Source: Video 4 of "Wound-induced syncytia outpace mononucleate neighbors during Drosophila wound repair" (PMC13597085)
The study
The authors use a single pulse of a UV laser to wound the notum (a single-layered epithelium on the back of the thorax) of living Drosophila pupae, about 12-18 h after puparium formation, and film how the surrounding cells behave during repair, including whether cells combine with one another.

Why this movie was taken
Most of the paper's movies label the epithelium; this one labels blood cells (hemocytes) instead. Genotype hml-Gal4, UAS-GFP: blood cells make cytoplasmic GFP, shown here in greyscale. No epithelial marker is mentioned for this movie. Single panel, maximum projection of a Z-stack, so depth is not visible. A red "W" in the first frame marks the wound site. The printed clock runs from 0.0 to 6.0 hr; it is not stated whether the 0.0 frame is just before or just after the laser pulse. Scale bar 50 µm. It is one of six similar wounds.

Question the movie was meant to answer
What do GFP-labelled blood cells do around a wound over several hours, and where is their GFP found over that time?

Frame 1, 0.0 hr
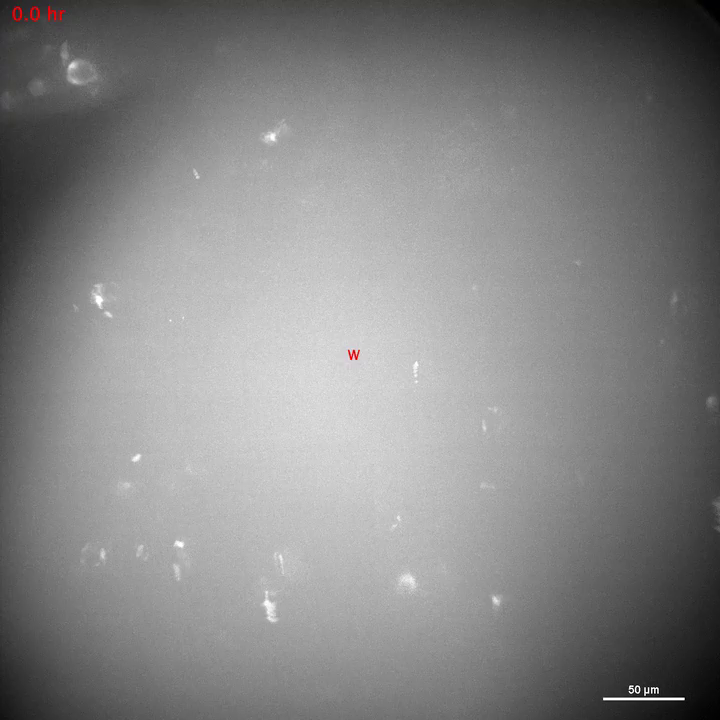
The pupal notum is a single epithelial sheet under cuticle, with its basal side facing the hemolymph-filled body cavity. Hemocytes live in that cavity; most are plasmatocytes, macrophage-like cells that crawl, engulf dying cells and debris, and at this stage clear tissue broken down by metamorphosis. In other Drosophila wounds, damage signals draw them in within minutes to hours. Because hml-Gal4 drives GFP in the hemocyte cytoplasm, the reporter can show both where these cells go and whether their contents go elsewhere: if a hemocyte fused with an epithelial cell, GFP should spread into that cell, whereas hemocytes that only crawl and engulf should keep it.

At 0.0 hr no recruitment is evident. The labelled cells are sparse and scattered, mostly about 90 µm or more from the wound mark, and none lies at it; the nearest signal is a beaded streak roughly 40 µm away, perhaps a cell fragment or debris. Several cells have a bright rim or patches around a dark interior, probably large phagocytic vacuoles that exclude cytoplasmic GFP, which would fit macrophages already feeding. The broad central glow has no cell outlines, so it is probably out-of-focus light or autofluorescence, not epithelial GFP. The unlabelled epithelium, and so the wound's edge, cannot be seen.

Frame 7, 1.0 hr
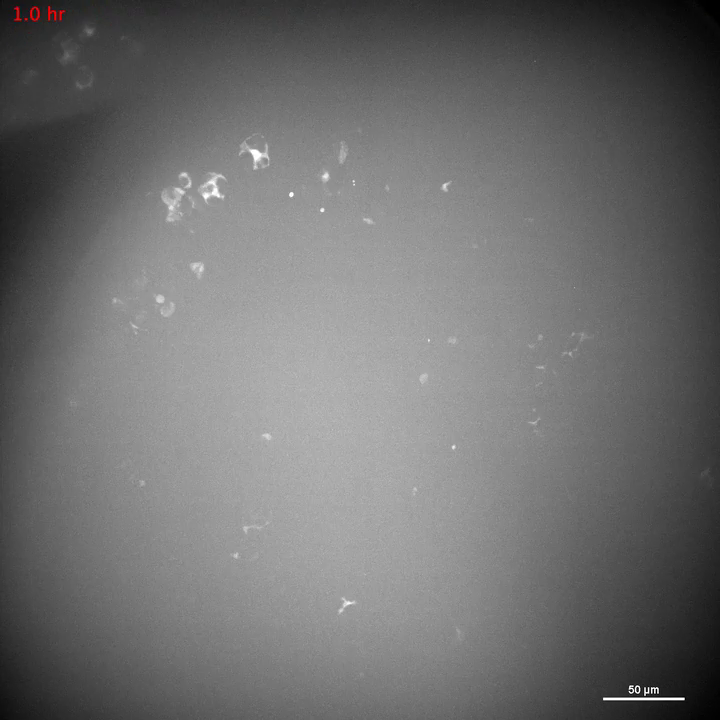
The hemocytes are remodelling and redistributing around the wound, but they have not yet gathered at it. Many of the labelled cells on one flank have gone from view, while vacuolated cells have collected on the opposite side, about 110-145 µm from the original mark. Others put out thin, branched processes, as expected of macrophages crawling by actin-driven protrusions. The half-hour gaps are too long to follow individuals, so cells may have crawled, drifted in hemolymph or changed depth.

The bright cytoplasm around dark, rounded spaces is clearer now, strengthening the case for phagosomes full of engulfed material. This feeding could be routine metamorphic clearance rather than a wound response.

The nearest signals, small and about 45 µm from the mark, were already there at 0.5 hr. They shift alongside other specks, suggesting movement of the tissue or sample rather than homing. GFP stays in discrete cells and fragments, with no labelled epithelial outlines, so nothing yet indicates transfer.

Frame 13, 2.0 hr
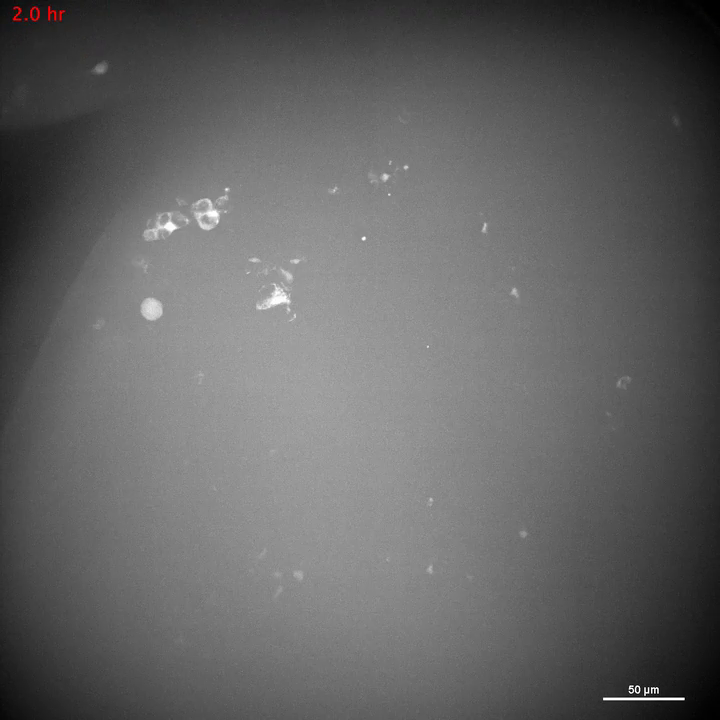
At least one macrophage-like hemocyte now lies on the wound-facing side of the vacuolated group, roughly 60 µm from the original mark, with small labelled pieces as near as 42 µm. It is bright and ragged, with processes around it, consistent with active crawling and membrane ruffling. At 1.5 hr the nearest labelled cells on this side were about 75-95 µm away, so hemocytes have moved inward here, though the gaps prevent matching individuals. About 23% of the labelled area now lies within 90 µm of the mark, up from about 7% at 1.0 hr and 12% at 1.5 hr. Most cells are still distant and fewer are visible on the far flank, so this is early evidence of wound attraction; local patrolling or hemolymph drift remain possible.

Farther out, the vacuolated group looked flatter at 1.5 hr, then again showed GFP-rich cytoplasm stretched around several rounded spaces. These are probably phagosomes, though hemocytes wrapped around unlabelled cells could look similar. A smooth, evenly filled sphere about 14 µm across is probably a rounded, poorly attached hemocyte. GFP still shows no epithelial outlines, so fusion is not evident.

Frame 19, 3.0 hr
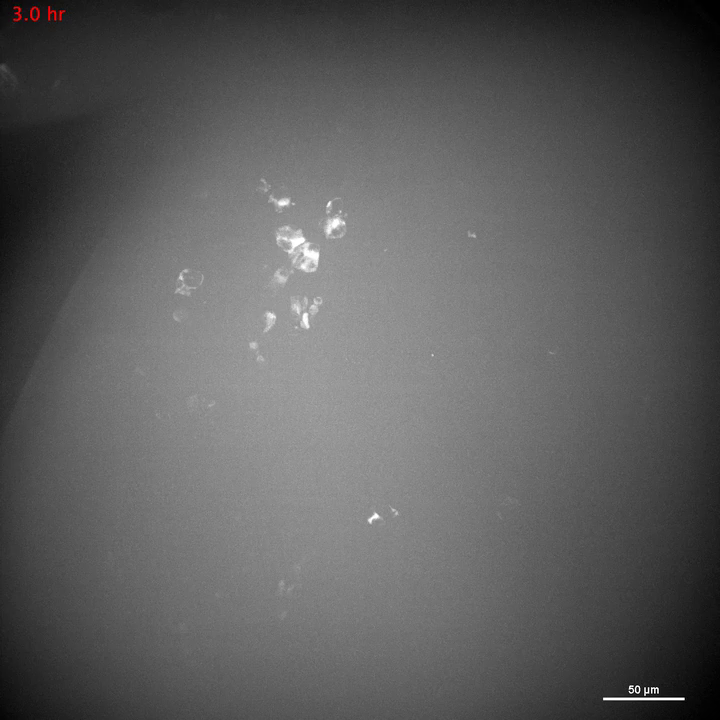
The hemocytes are now gathering on one side of the wound, which strengthens the case for recruitment. At 2.5 hr most of the large vacuolated cells were still about 115-120 µm from the original mark, one with spiky protrusions like those of a crawling macrophage, while two smaller bodies already lay about 45-55 µm away. By 3.0 hr several large cells lie about 70-85 µm away, with smaller ones at 40-60 µm and the nearest edge at 32 µm. About 70% of the labelled area is now within 90 µm of the mark, up from 22% half an hour before. If these are the same large cells, they covered about 40 µm in half an hour, or 1.4 µm/min, well within reach of pupal hemocytes, which crawl toward wounds at 2.5-3.5 µm/min in other work (PMC6113741). A small speck near the wound barely moved, so tissue or sample shift cannot explain the advance, though hemolymph flow could contribute. The draw is probably damage signals or dying-cell debris.

The arrivals keep GFP around dark, phagosome-like spaces, and two press together with distinct outlines. The smooth sphere was gone by 2.5 hr; its fate is unknown. No hemocyte has reached the mark itself, but in another wound from this study the damaged area reached 35-40 µm from its centre, so the nearest may be at the wound's margin. GFP outlines no epithelial cells, so transfer is still not evident.

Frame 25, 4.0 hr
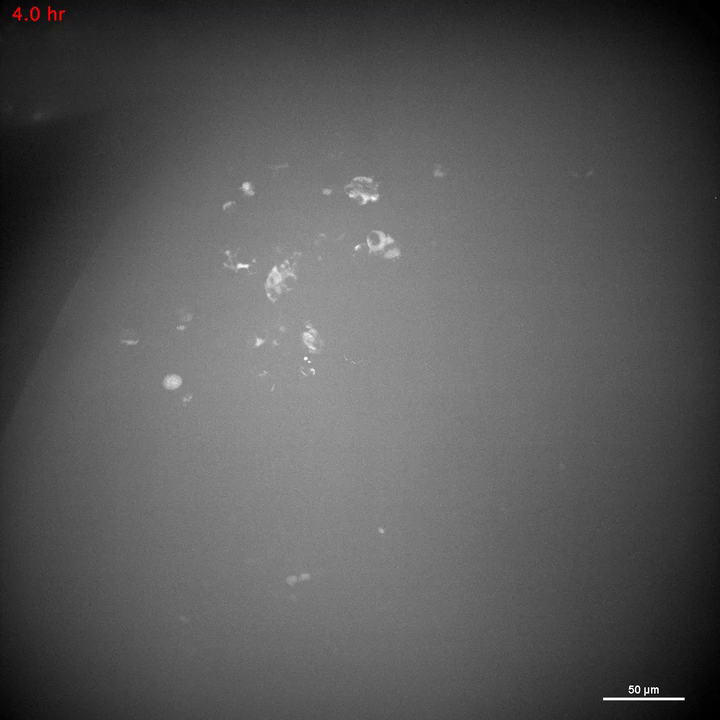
The hemocytes hold their ground near the wound and fan out around one side of it, while the nearest one moves further in, so the recruitment seen at 3.0 hr has lasted. The tight cluster has broken up: by 3.5 hr large vacuolated cells stood apart at about 65-85 µm from the original mark, and now two groups sit about 65-70 µm away and a frothy cell about 100 µm away. Just over half of the labelled area is still within 90 µm, against about 70% at 3.0 hr. A smaller cell with bright fragments has edged inward, from about 41 µm at 3.0 hr to 35 µm and now 28 µm, with its near edge at 20 µm. This looks like local searching or feeding by cells kept near the damage, not dispersal, though individuals cannot be followed.

From 3.5 hr a faint arc of specks, within about 10 µm of the mark, shows at the wound centre and has not moved. It is probably laser scar or debris in the wound rather than a hemocyte, and its stillness means whole-sample shift does not explain the inward step.

GFP still outlines multiple dark spaces, consistent with continued phagocytosis, and another cell has thin, branched processes. The fragments could be hemocyte pieces, perhaps shed as cells die, or parts of cells at other depths. A smooth sphere has appeared, at about 12 µm smaller than the earlier one, and shifted about 24 µm in half an hour, as a loosely attached hemocyte might. No GFP-filled epithelial cells appear around the wound.

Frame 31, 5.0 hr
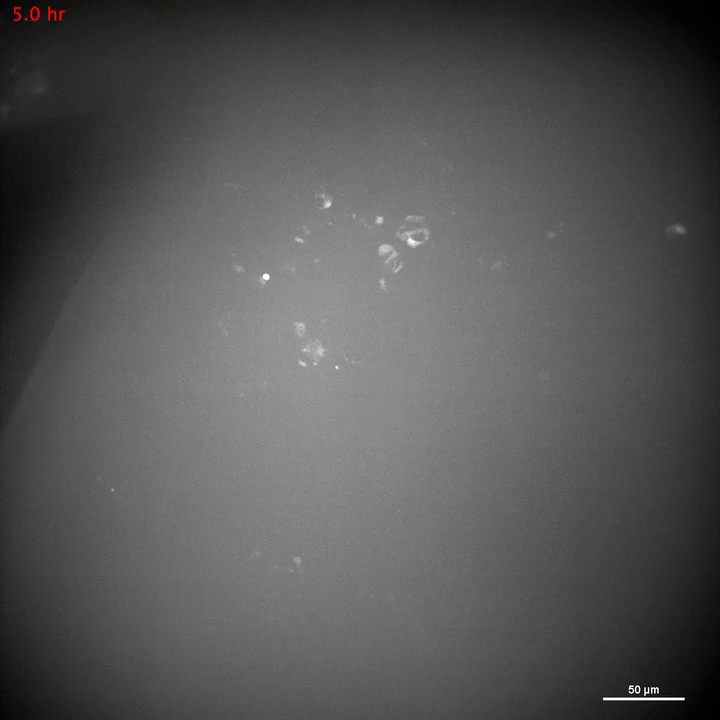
The hemocytes remain concentrated beside the wound, and the nearest one is now closer than before. About three-quarters of the visible labelled area lies within 90 µm of the original mark, against about half at 4.0 and 4.5 hr. The nearest large cell lay about 42 µm away at 4.5 hr, then about 25 µm away at 5.0 hr, with its near edge at 17 µm, slightly inside its 4.0 hr position. If this is one cell, it backed off and returned, so its approach is irregular rather than straight homing. It now appears thin and star-shaped, like a macrophage spreading. A frothy cell has probably moved from about 100 to 85 µm, still wrapped around phagosome-like spaces.

Another vacuolated group faded in place at 4.5 hr, then disappeared, and the smooth sphere is also gone. These cells may have changed depth, left or died. An intensely bright body, 4-5 µm across, could be a condensed cell corpse or autofluorescent debris.

Tiny bright granules appear to have stepped inward, from about 30 to 20 and then 13 µm from the mark, while the arc of specks at the wound centre stayed put; a dim process could be carrying them. No GFP fills epithelial cells.

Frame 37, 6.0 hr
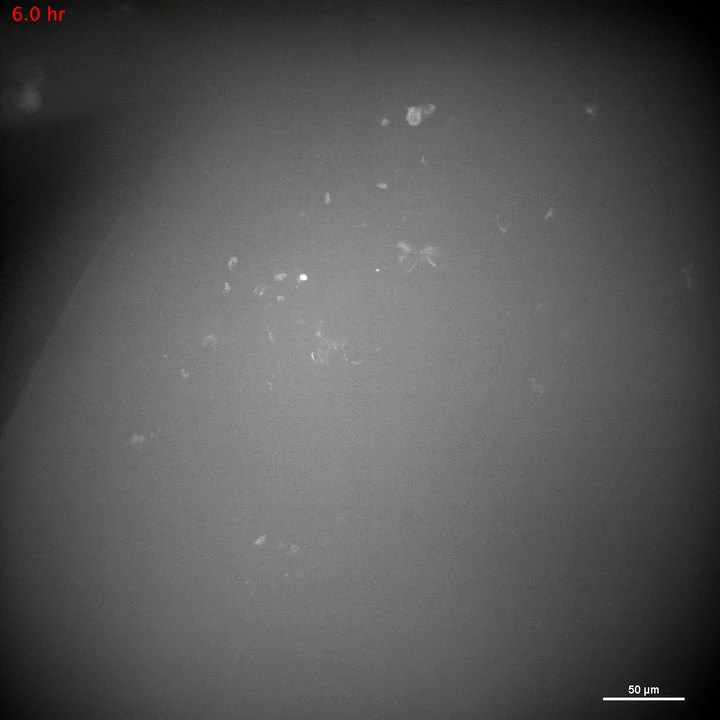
Hemocytes still linger near the wound in thinner numbers, and the nearest one seems to be exploring the wound itself. It has probably flattened further: its bright body at 5.0 hr, about 25 µm from the original mark, is by 6.0 hr a set of thin arcs and strands about 20 µm away, reaching to about 11 µm. These end near the arc of specks that has sat at the wound centre since 3.5 hr, so those specks may not belong to this cell. The vacuolated pair stays 65-80 µm away and fades into streaks, perhaps by spreading or changing depth.

The bright 5 µm body moved about 22 µm by 5.5 hr, then 10 µm another way, with a dim GFP patch beside it. A hemocyte is probably carrying it, perhaps as engulfed debris.

Small hemocytes now lie scattered farther out on several sides, and one vacuolated cell has come into view about 155 µm away. Roughly half of the labelled area is still within 90 µm of the mark, where about 3% was at 0.0 hr, yet the cells never centred on it. Over six hours, GFP has stayed in discrete cells and fragments and never visibly filled epithelium. The glow over the wound shows no local rise, so hemocyte-epithelial fusion is unsupported here, although GFP diluted to less than about 2% of that glow could be missed.

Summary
Hemocytes patrol the hemolymph-filled space beneath the notum epithelium, crawling and engulfing debris, and in other fly wounds damage signals draw them in. Here they were sparse at 0.0 hr, mostly 90 µm or more from the wound mark, with about 3% of the labelled area closer than that. By 2.0 hr, cells with GFP-rich cytoplasm around phagosome-like spaces had collected on one flank, and a ragged, probably crawling cell lay about 60 µm from the mark. At 3.0 hr several vacuolated cells stood 70-85 µm away, with smaller ones at 40-60 µm, and about 70% of the labelled area lay within 90 µm. From 4.0 hr the cluster loosened around one side of the wound, but half or more of the labelled area stayed within 90 µm to 6.0 hr, which fits lasting, one-sided recruitment with local searching. The nearest cell came in irregularly: about 28 µm at 4.0 hr, back to 42 µm at 4.5 hr, 25 µm and star-shaped at 5.0 hr, then thin arcs and strands about 20 µm away at 6.0 hr, probably a flattening hemocyte. The wound's edge is unlabelled, but in another wound from this study damage reached 35-40 µm from the centre, so the nearest cells may have been beneath damaged tissue. GFP stayed in discrete cells and fragments throughout.

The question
The movie answers this in large part. GFP-labelled hemocytes approach the wound from one side (2.0 and 3.0 hr), stay near it in a looser group (4.0 to 6.0 hr), and one reaches within about 11-20 µm of its centre, without massing on the mark. Their GFP remains in separate cells, processes and fragments in every frame; no epithelial cell visibly fills with it, and the glow over the wound shows no local rise. This gives no support for hemocytes fusing with the epithelium. It does not exclude fusion: GFP diluted to less than about 2% of the background glow would be missed, epithelial borders are unlabelled, depth is lost, and unlabelled hemocytes would not be seen. The cause of the gathering is uncertain without an unwounded control or tracking of individual cells at shorter intervals than the half-hour used here.

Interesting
1. Many hemocytes wrap GFP-rich cytoplasm around several large dark spaces (2.0 and 3.0 hr). They are probably phagosomes full of wound debris or of tissue dying in metamorphosis. I am fairly confident of phagosomes, but not of their source. Such cells were present far from the wound by 1.0 hr, so much of the load may predate arrival. An epithelial marker, an acidic-compartment dye and unwounded pupae would distinguish these.

2. The cell nearest the mark seems to change from a compact star (5.0 hr) to thin arcs (6.0 hr), beside a motionless arc of specks at the wound centre that is probably scar or debris. It may be spreading over exposed matrix or damaged cells; fragmentation or a change of depth could look similar. Confidence is low to moderate. Faster imaging of hemocyte actin with an epithelial label, viewed in depth, would test this.

3. An intensely bright 5 µm body appears by 5.0 hr and moves, with dim GFP beside it (5.0 and 6.0 hr). A hemocyte may be carrying a condensed corpse, possibly of another hemocyte, or autofluorescent debris. Confidence is low. Imaging pupae without GFP, and adding a membrane label and a caspase reporter, would separate these.

